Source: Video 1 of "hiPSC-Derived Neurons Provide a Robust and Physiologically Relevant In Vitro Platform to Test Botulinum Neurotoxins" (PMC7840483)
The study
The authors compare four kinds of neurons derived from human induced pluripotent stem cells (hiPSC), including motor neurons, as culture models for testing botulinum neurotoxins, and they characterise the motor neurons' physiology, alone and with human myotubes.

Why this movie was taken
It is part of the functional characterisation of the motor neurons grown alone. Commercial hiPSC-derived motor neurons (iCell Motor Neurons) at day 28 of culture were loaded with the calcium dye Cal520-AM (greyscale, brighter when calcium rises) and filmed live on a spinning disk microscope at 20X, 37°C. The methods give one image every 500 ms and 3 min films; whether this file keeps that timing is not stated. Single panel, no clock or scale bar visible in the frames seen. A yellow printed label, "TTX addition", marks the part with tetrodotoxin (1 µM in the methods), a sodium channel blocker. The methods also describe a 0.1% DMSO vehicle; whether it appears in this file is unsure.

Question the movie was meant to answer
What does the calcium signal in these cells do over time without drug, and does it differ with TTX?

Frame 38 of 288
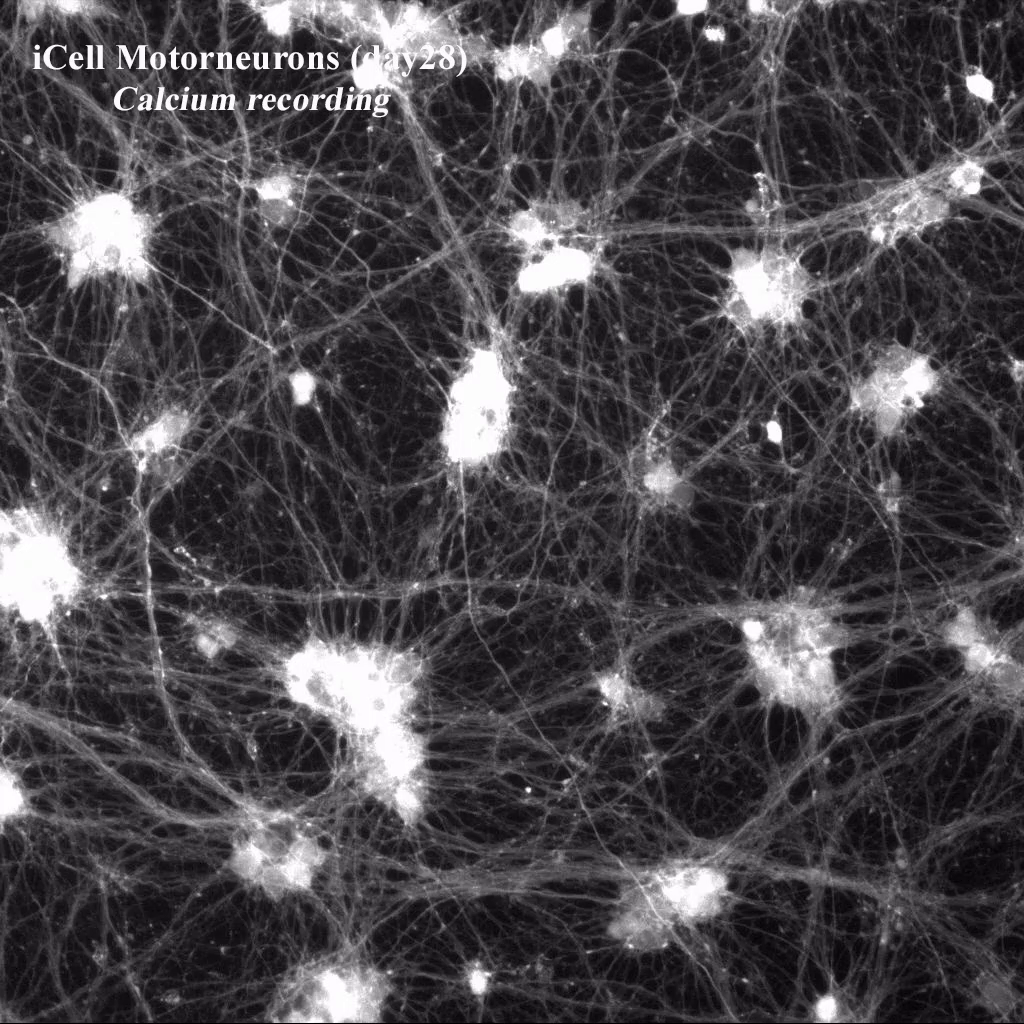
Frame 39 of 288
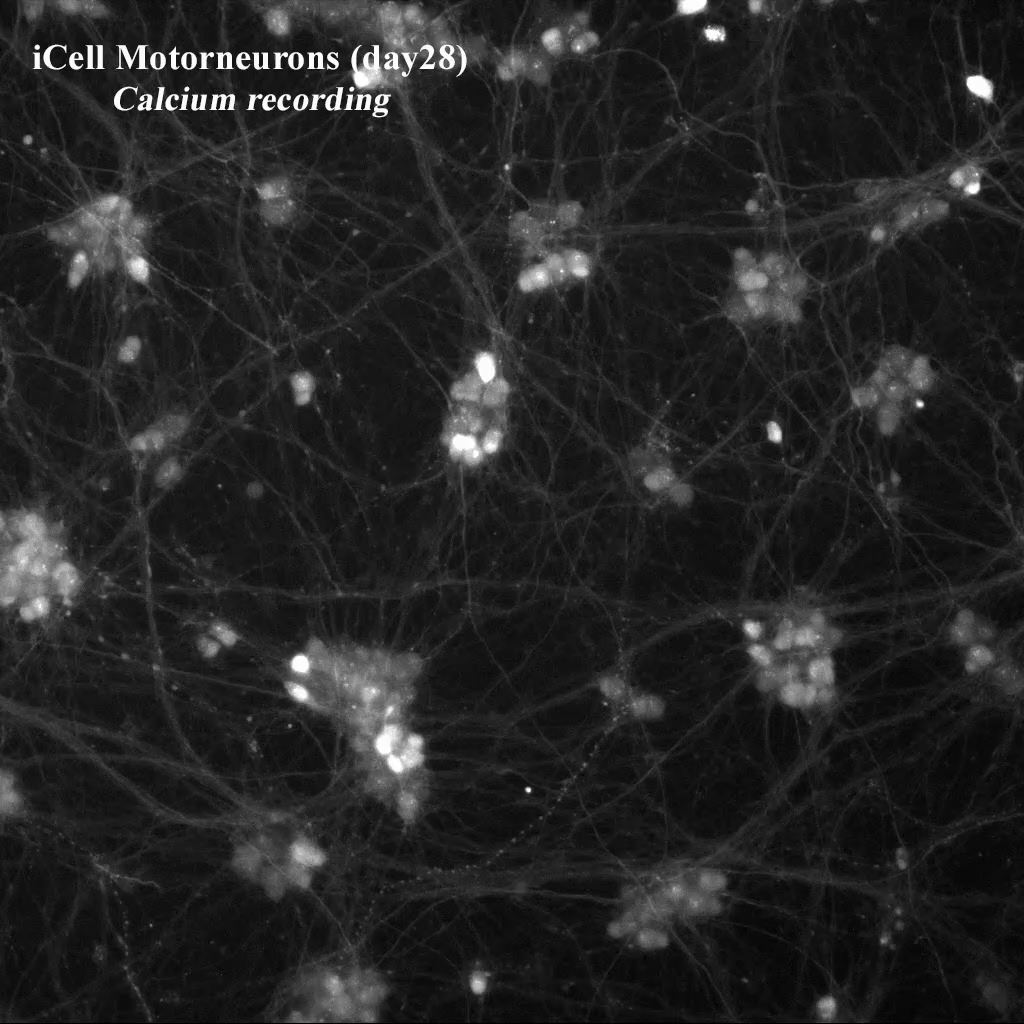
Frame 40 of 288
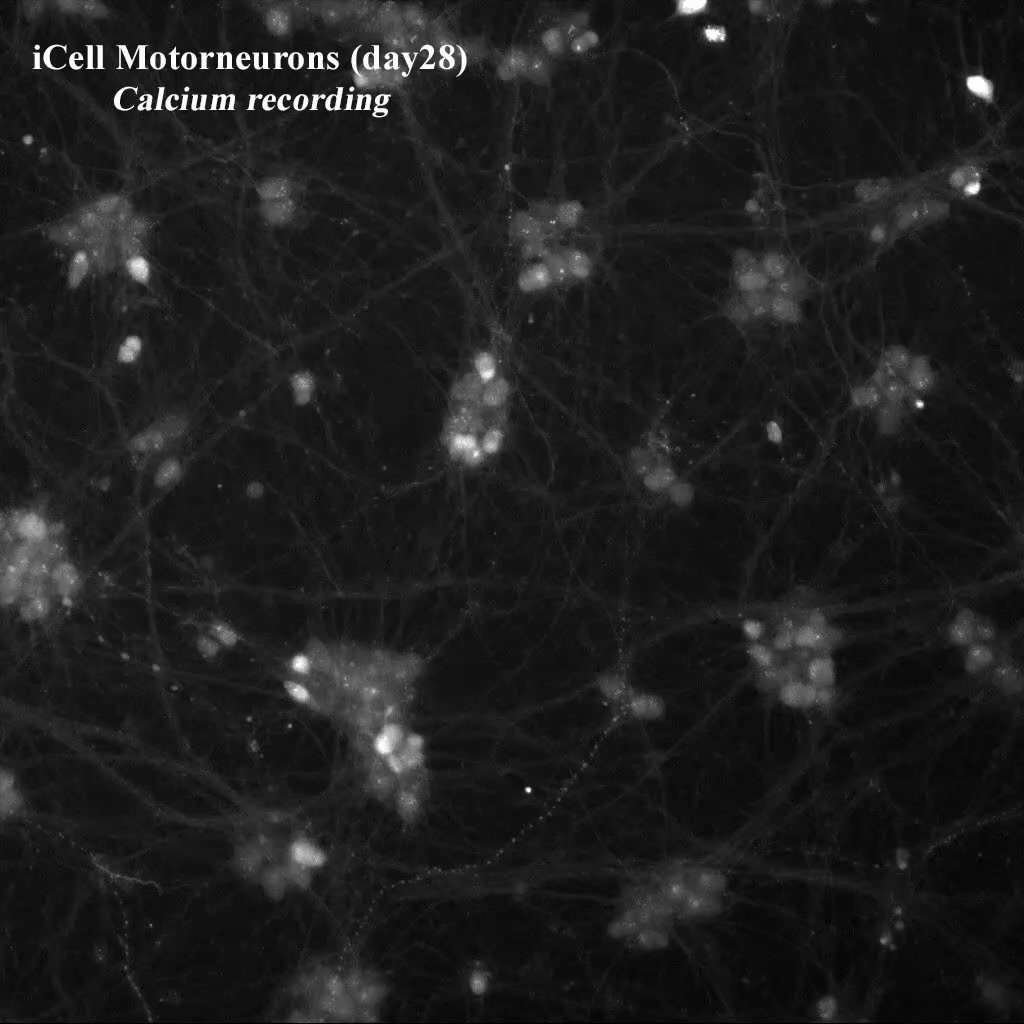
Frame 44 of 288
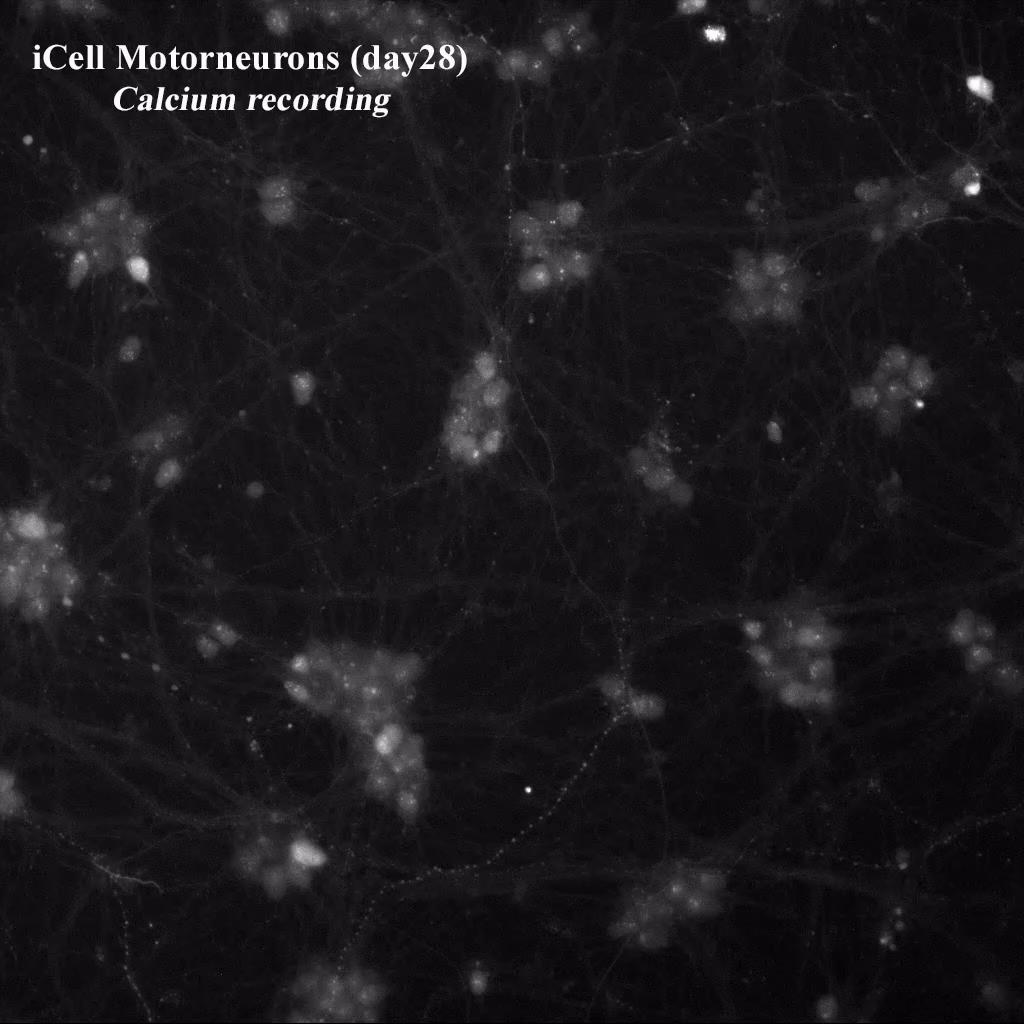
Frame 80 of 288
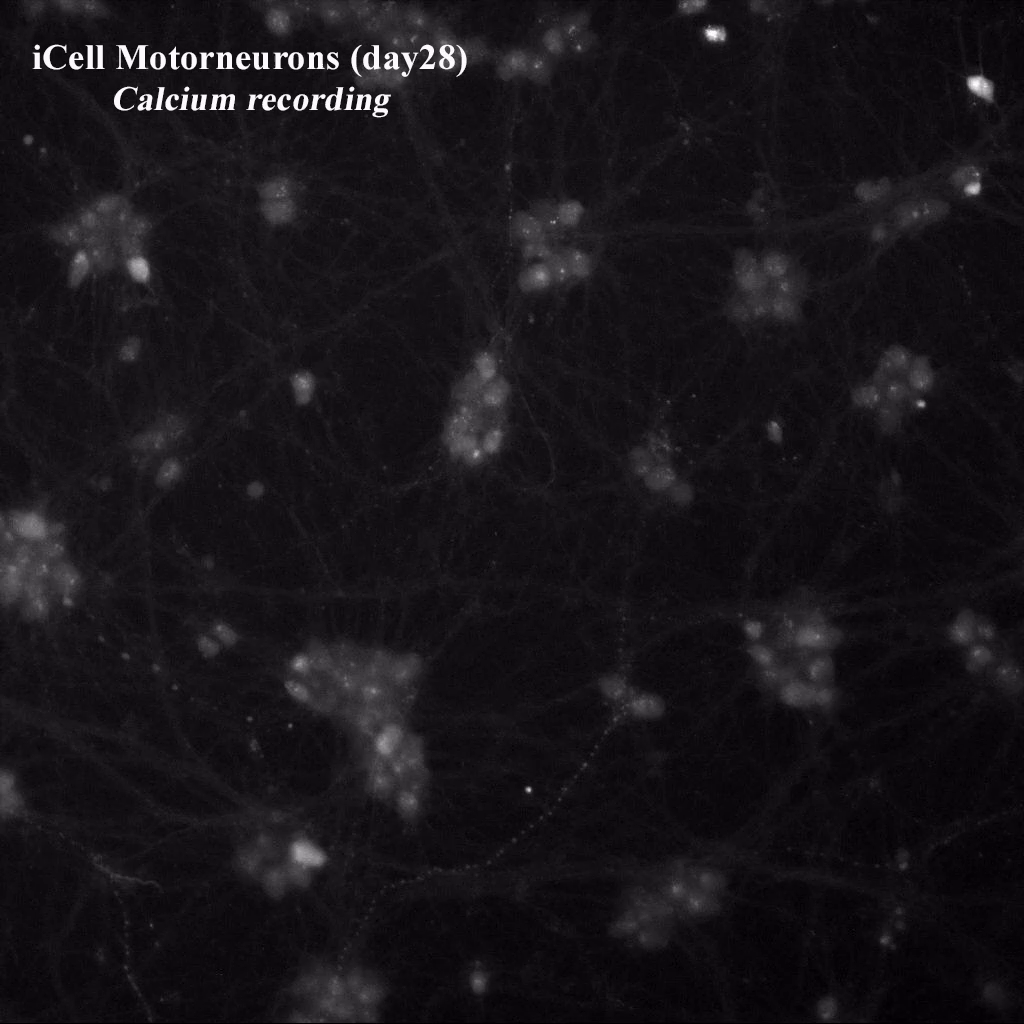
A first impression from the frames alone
Two bundle somata show a strong, long transient after the second and third bursts but not after the first. Seen: at frames 103, 106 and 107, and again at 171 and 173, these two somata stand out clearly above their surroundings while the clusters fade. At 39, 40 and 42 the same cells look only slightly raised, although the first burst was at least as strong over the field. The notes mention their late rise but not the contrast with burst one. Inference: recruitment of follower cells may depend on recent history, for example strengthened synapses, a subthreshold state that differs at each burst, or inhibition that was stronger during the largest burst.

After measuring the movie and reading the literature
Two cells skip a burst after firing alone
Two touching cells in a motor neuron culture lit up just after two of three network bursts; they had also lit up together on their own 18 frames before the burst they skipped, so chance or slow recovery explains the miss better than gradual strengthening.

The contrast is real. Two touching round cells at the upper right respond strongly and late after bursts 2 and 3 and not after burst 1. After burst 2 they peak at 1.6 and 2.0 dF/F two frames after the network peak; after burst 3 at 1.5 and 1.8, one frame after. After burst 1 both lie on their baseline once light from neighbouring axons fades. Burst 1 was the largest of the three, and other delayed cells respond in the same frames, so neither a weak burst nor compression hides a response.

The sampled frames missed an important event. At frames 19-22, before any burst, both cells brighten together as strongly as they later do after bursts, while the bundle beside them stays dark. They were able to respond before burst 1. This speaks against the idea that earlier bursts had to build them up, without strictly excluding a stronger burst input. Their own last event was 18 frames before the burst they skipped (about 9 s if the published 0.5 s per frame holds), and 83 and 67 frames before those they joined.

Is the skip a recovery period? The wider test does not support a general rule. Among five groups of cells with both solitary events and late responses, three of five responded late within about 30 frames of a solitary event, and five of ten cases did at longer or unknown intervals. Two of two groups at 18 frames or less skipped and three of three at about 19-24 responded, but that cut-off was drawn after seeing the data. One skip in three bursts would fall on the shortest interval by chance one time in three. I therefore rank irregular recruitment slightly above recovery.

The pair's late onset, longer events and shared timing in 3 of 3 events set it apart from the main population, in which 93-100 of 105 regions peak in the burst frame. Coupled non-neuronal or immature cells would fit, but no marker tells us, and quiet-time signals of the two do not correlate. Astrocytes in mice show delay and refractoriness; variable participation of single cells is reported in human stem cell networks. The pair is silent in TTX, but three earlier events are too few for that to say much.

The source paper shows whole-well traces only, and none of the five other movies can test this. This is a confirmed small observation with an untested cause. Long recordings of the same cells over many bursts, then glial staining, would decide.

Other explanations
1. Refractory after the pair's own event 18 frames earlier: about 0.35. For: 1 skip, at the shortest of 3 intervals, in cells shown to be competent; the pair (844,573)/(808,480) also lacked a late response 12 frames after its joint event, so 2 of 2 groups with at most 18 frames skipped. Delay and refractoriness are known for astrocytes. Against: 3 of 3 groups with about 19-24 frames responded: (343,133) at 19, (929,615)/(925,630) at 22, (488,257) at about 24. A cut-off between 18 and 19 frames is post hoc. The second pair also skipped burst 3, 65 frames after its last late event, and (488,257) ignored bursts 1 and 2 with no event seen before. With one skip in three, the shortest interval is hit by chance 1 time in 3.

2. Strengthening of inputs across bursts (first reader): about 0.07. Against: a full-size event came before burst 1, and the response did not grow from burst 2 to 3. Not strictly excluded, since that event was outside a burst.

3. Stronger inhibition in the largest burst (first reader): about 0.1. For: burst 1 is the largest of 3. Against: no direct evidence, and 4 regions were late in all 3 bursts.

4. Artefact: about 0.03. Against: clear frames 41-48, small drift, delayed neighbours visible.

Cell type is open: TUJ1-positive cells are 96.7% in the paper, so a few other cells are possible; immature or weakly connected neurons fit equally.

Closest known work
Nearest: PMC5845705 (passages opened), human stem cell-derived networks: participating neurons were not active in every network event and their calcium rise varied. Same: variable participation per cell. Left as new: only the late onset in a touching pair and a solitary event shortly before its skip, seen once.

PMC10278990 (passages opened), mouse cortex: astrocytes respond later than neurons and weakly to a second run within 30 s. Same: delay, and loss of response soon after an event. Differs: in vivo, identified astrocytes, delay of seconds.

PMC3893197 (passages opened): slow joint events in putative neurons and astrocytes that persist in TTX. Differs: none seen in this pair in TTX.

PMC10060658 and PMC7581002 (passages opened): iPSC cultures with glia; no matching skip in the passages read.

PMC12440239 (passages opened): mentions store depletion in astrocytes as a modelled idea. PMC10089924 (opened): no match for the terms searched.

PMC12607754 (abstract only): gap junctions in calcium oscillations of human immature neurons.

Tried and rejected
Rejected: glare, drift and repeated frames. Rejected: a general refractory rule, since 3 of 5 groups respond late within about 30 frames of a solitary event, against 5 of 10 at longer or unknown intervals. No local trigger for the frame-20 event: 7 of 7 bundle spots stayed flat; of 105 regions only (343,133), far away, also rose, and it started earlier. Against coupling: the pair shows no co-fluctuation in quiet frames (r = 0.03; control 0.12), which may only reflect noise. The late-response criterion in a check also flags brightly saturating cluster cells, so its total of 20 late regions is an upper count.

